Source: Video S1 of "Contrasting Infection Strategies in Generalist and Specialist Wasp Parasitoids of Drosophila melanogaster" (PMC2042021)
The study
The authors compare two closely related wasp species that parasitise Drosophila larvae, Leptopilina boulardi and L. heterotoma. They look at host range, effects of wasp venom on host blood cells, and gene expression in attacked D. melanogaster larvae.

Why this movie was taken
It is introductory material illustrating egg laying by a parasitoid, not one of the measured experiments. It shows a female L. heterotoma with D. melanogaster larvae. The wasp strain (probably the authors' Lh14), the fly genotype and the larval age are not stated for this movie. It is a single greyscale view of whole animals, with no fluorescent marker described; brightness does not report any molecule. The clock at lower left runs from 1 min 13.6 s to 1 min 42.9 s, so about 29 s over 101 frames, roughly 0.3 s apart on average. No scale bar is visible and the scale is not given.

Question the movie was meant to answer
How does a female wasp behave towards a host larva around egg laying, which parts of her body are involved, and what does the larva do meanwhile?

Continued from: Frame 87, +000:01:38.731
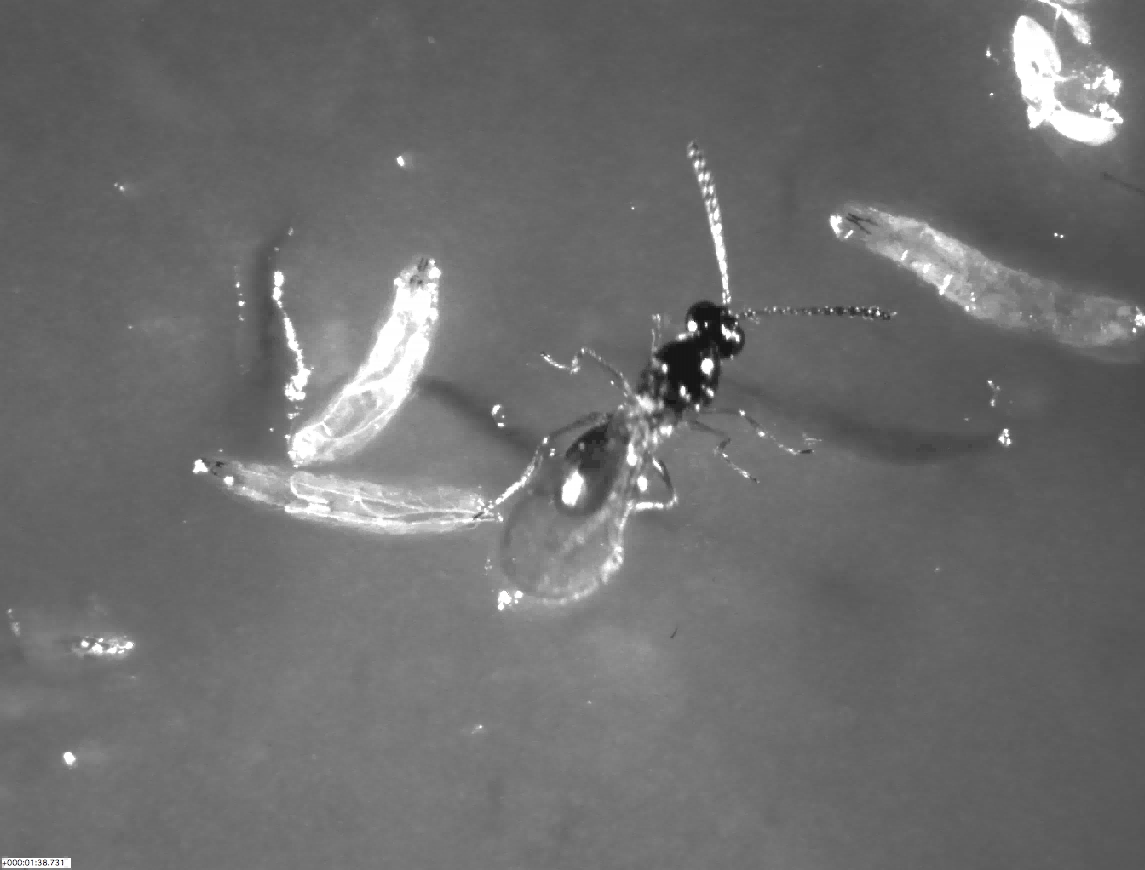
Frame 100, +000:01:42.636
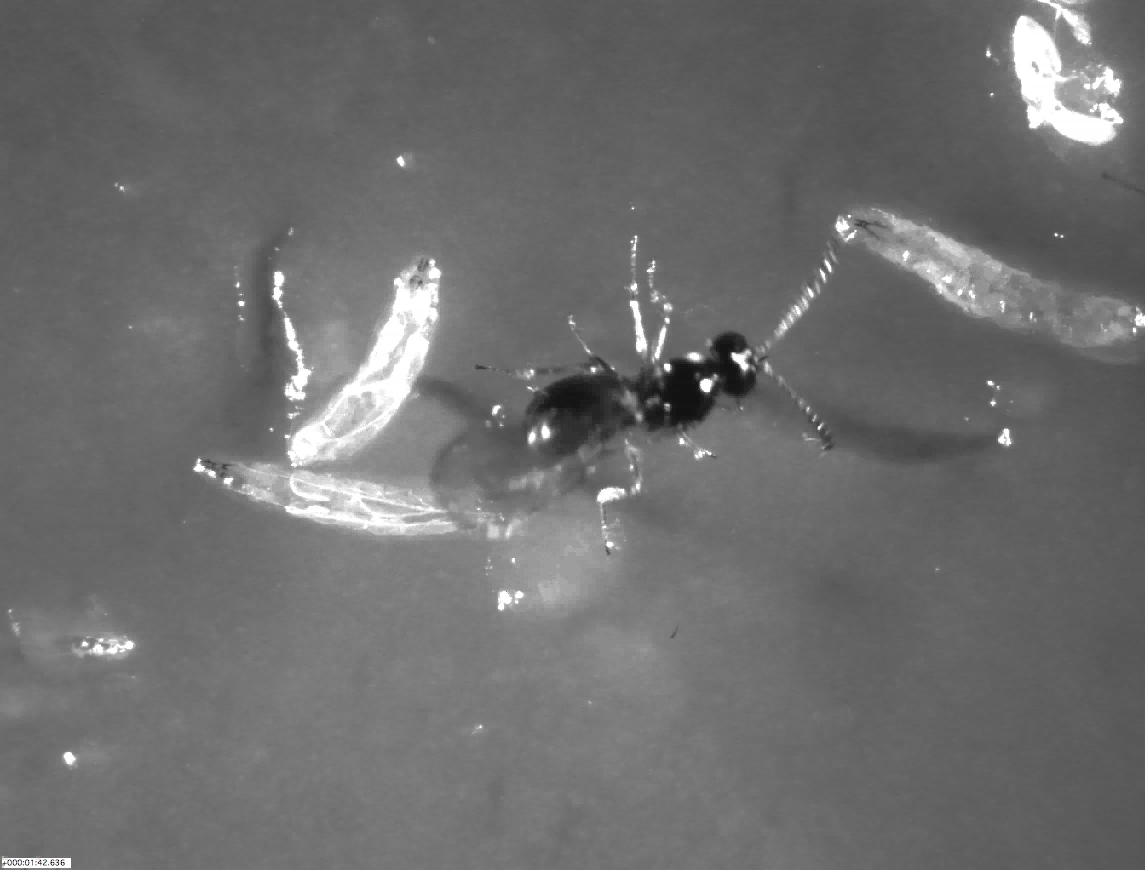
The female finishes with this host and turns toward another, after a short pause beside it. In about 0.3 s her hind foot leaves the host's hind tip, but her body then eases back until her abdomen lies almost against that tip. She stands there for nearly 2 s, until about 1:41.1, sweeping her antennae. She could be probing again or simply regaining her footing; with no strand visible, reinsertion is unsupported. Her abdomen then moves forward, leaving mainly the translucent wings over the larva's rear.

In the last 0.6 s she pivots toward the neighbouring larva, and one antenna reaches its mouthpart end, apparently touching it. This is the first clear candidate for antennal contact with a host here. Antennal chemoreceptors could be sampling the larva's cuticle, but the meeting may be chance, and no attack is seen.

The first host hardly moves, so freedom from the leg brings no flight. Fatigue, a resting pause or a venom effect are all possible; earlier crawling argues against immediate paralysis. The neighbour shows no clear recoil.

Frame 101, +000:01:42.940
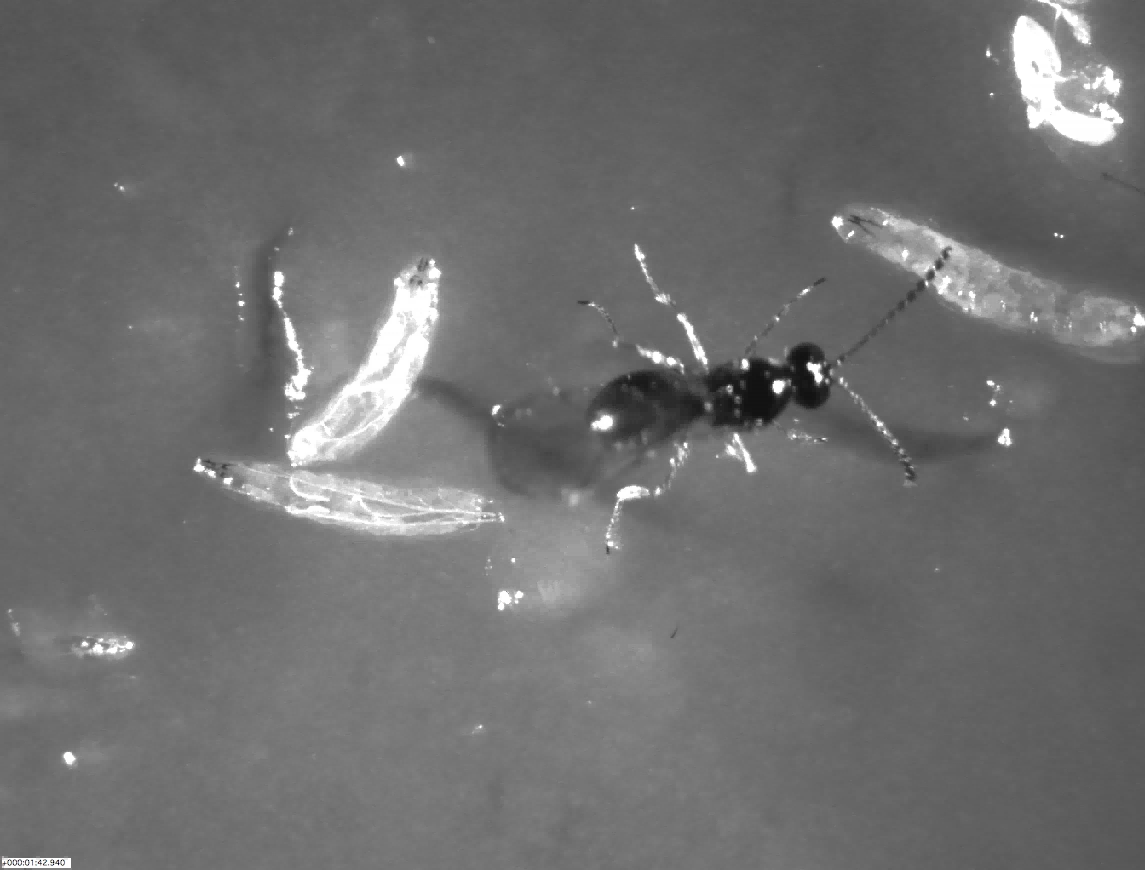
The female now walks clear of the first host, ending the contact, while one antenna meets the neighbouring larva again. In about 0.3 s she advances roughly a third of her body length. Two legs on the side nearer the neighbour swing forward, while the middle leg between them and the opposite hind leg keep their footholds, consistent with the alternating tripod gait of walking insects. Her antenna shifts from the neighbour's mouthpart end to its flank, seemingly lying over it. This repeated overlap makes chemical or touch sampling more plausible, but her body turns slightly away from the larva, so my reading of a turn toward a new host remains tentative.

The first host's uncovered hind end tapers with nothing attached, its tracheal trunks converging there, as expected of the larva's own spiracle-bearing tip. Neither larva visibly recoils or flees. The host's stillness cannot reveal whether it carries an egg or venom.

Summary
A *Leptopilina* female must reach the host's blood-filled cavity with a thin ovipositor while the larva can fight with its body-wall muscles. At 1:13.6 the female already stands over a larva, and by 1:15 she pivots with a braced stance. The host bends at about 1:16.2 and curls beneath her by 1:17.4, consistent with a response to puncture or touch. She steps off from 1:18.6 but keeps contact with it. A hair-thin link shows from about 1:20.3. From about 1:21.5 to 1:36.6 a strand, probably the ovipositor, joins the underside of her abdomen to the larva, meeting it roughly a third of its length ahead of the hind tip. The host crawls on this tether, pulls it straight at about 1:24 and stops by about 1:29, although its head end keeps reaching. She turns around the anchor at 1:34.5, swings sharply, and the strand is off the flank by 1:37.5. A foot stays on the hind tip until about 1:39, she pauses beside it until 1:41, and she walks clear at 1:42.9, an antenna over a neighbouring larva. No egg, venom or blood cell is visible.

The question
The movie answers this partly. The female stands over the host, braces and repositions with her legs, swings her abdomen toward it, and stays joined to it for at least 15 s by a probable ovipositor, traceable from 1:23.275 and clearest at 1:34.526. *L. heterotoma* accepts or rejects a host within seconds of inserting the ovipositor (PMC4605743), so so long a contact suits acceptance better than rejection, but does not prove it. Her antennae mostly sweep the substrate, so they do not visibly guide this phase. The larva bends and curls (1:16.231 to 1:17.401), crawls while attached (1:23.275 to 1:26.231), then mostly reaches with its head (1:34.526) and shows no rapid flight at 1:42.940. The first approach precedes the movie, and insertion through the cuticle and egg transfer cannot be seen, so successful egg laying is not shown.

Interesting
1. The host's hind end advances about 30% of its length while attached, then is nearly motionless from about 1:29, and it does not flee after the strand goes. A tether pulled straight, perhaps with the ovipositor clip, could explain the stop; venom, fatigue or the bent larva beside it could explain its persistence. I am confident of the stop, not its cause. Crawling speed could be compared after stings, sterile needle pricks and brief restraint, with dissection for eggs.

2. The female turns about 50° while the strand stays fixed to one place on the flank, and the same site seems to hold for many seconds before. This suggests a flexible ovipositor anchored in the cuticle, perhaps by the clip, a barb-like structure thought to stop struggling larvae pulling free (PMC3808285). I am fairly confident of the anchoring, less so of the clip. High-magnification side views, or freezing pairs mid-attachment for electron microscopy, could test it.

3. Her antennae overlap the neighbour (1:42.6 to 1:42.9) but were never clearly seen on the attacked host. Antennal sampling might matter mainly when choosing a host; chance contact is possible, so confidence is low. Antennal ablation and tracking of whole encounters, from approach to departure, could test this.

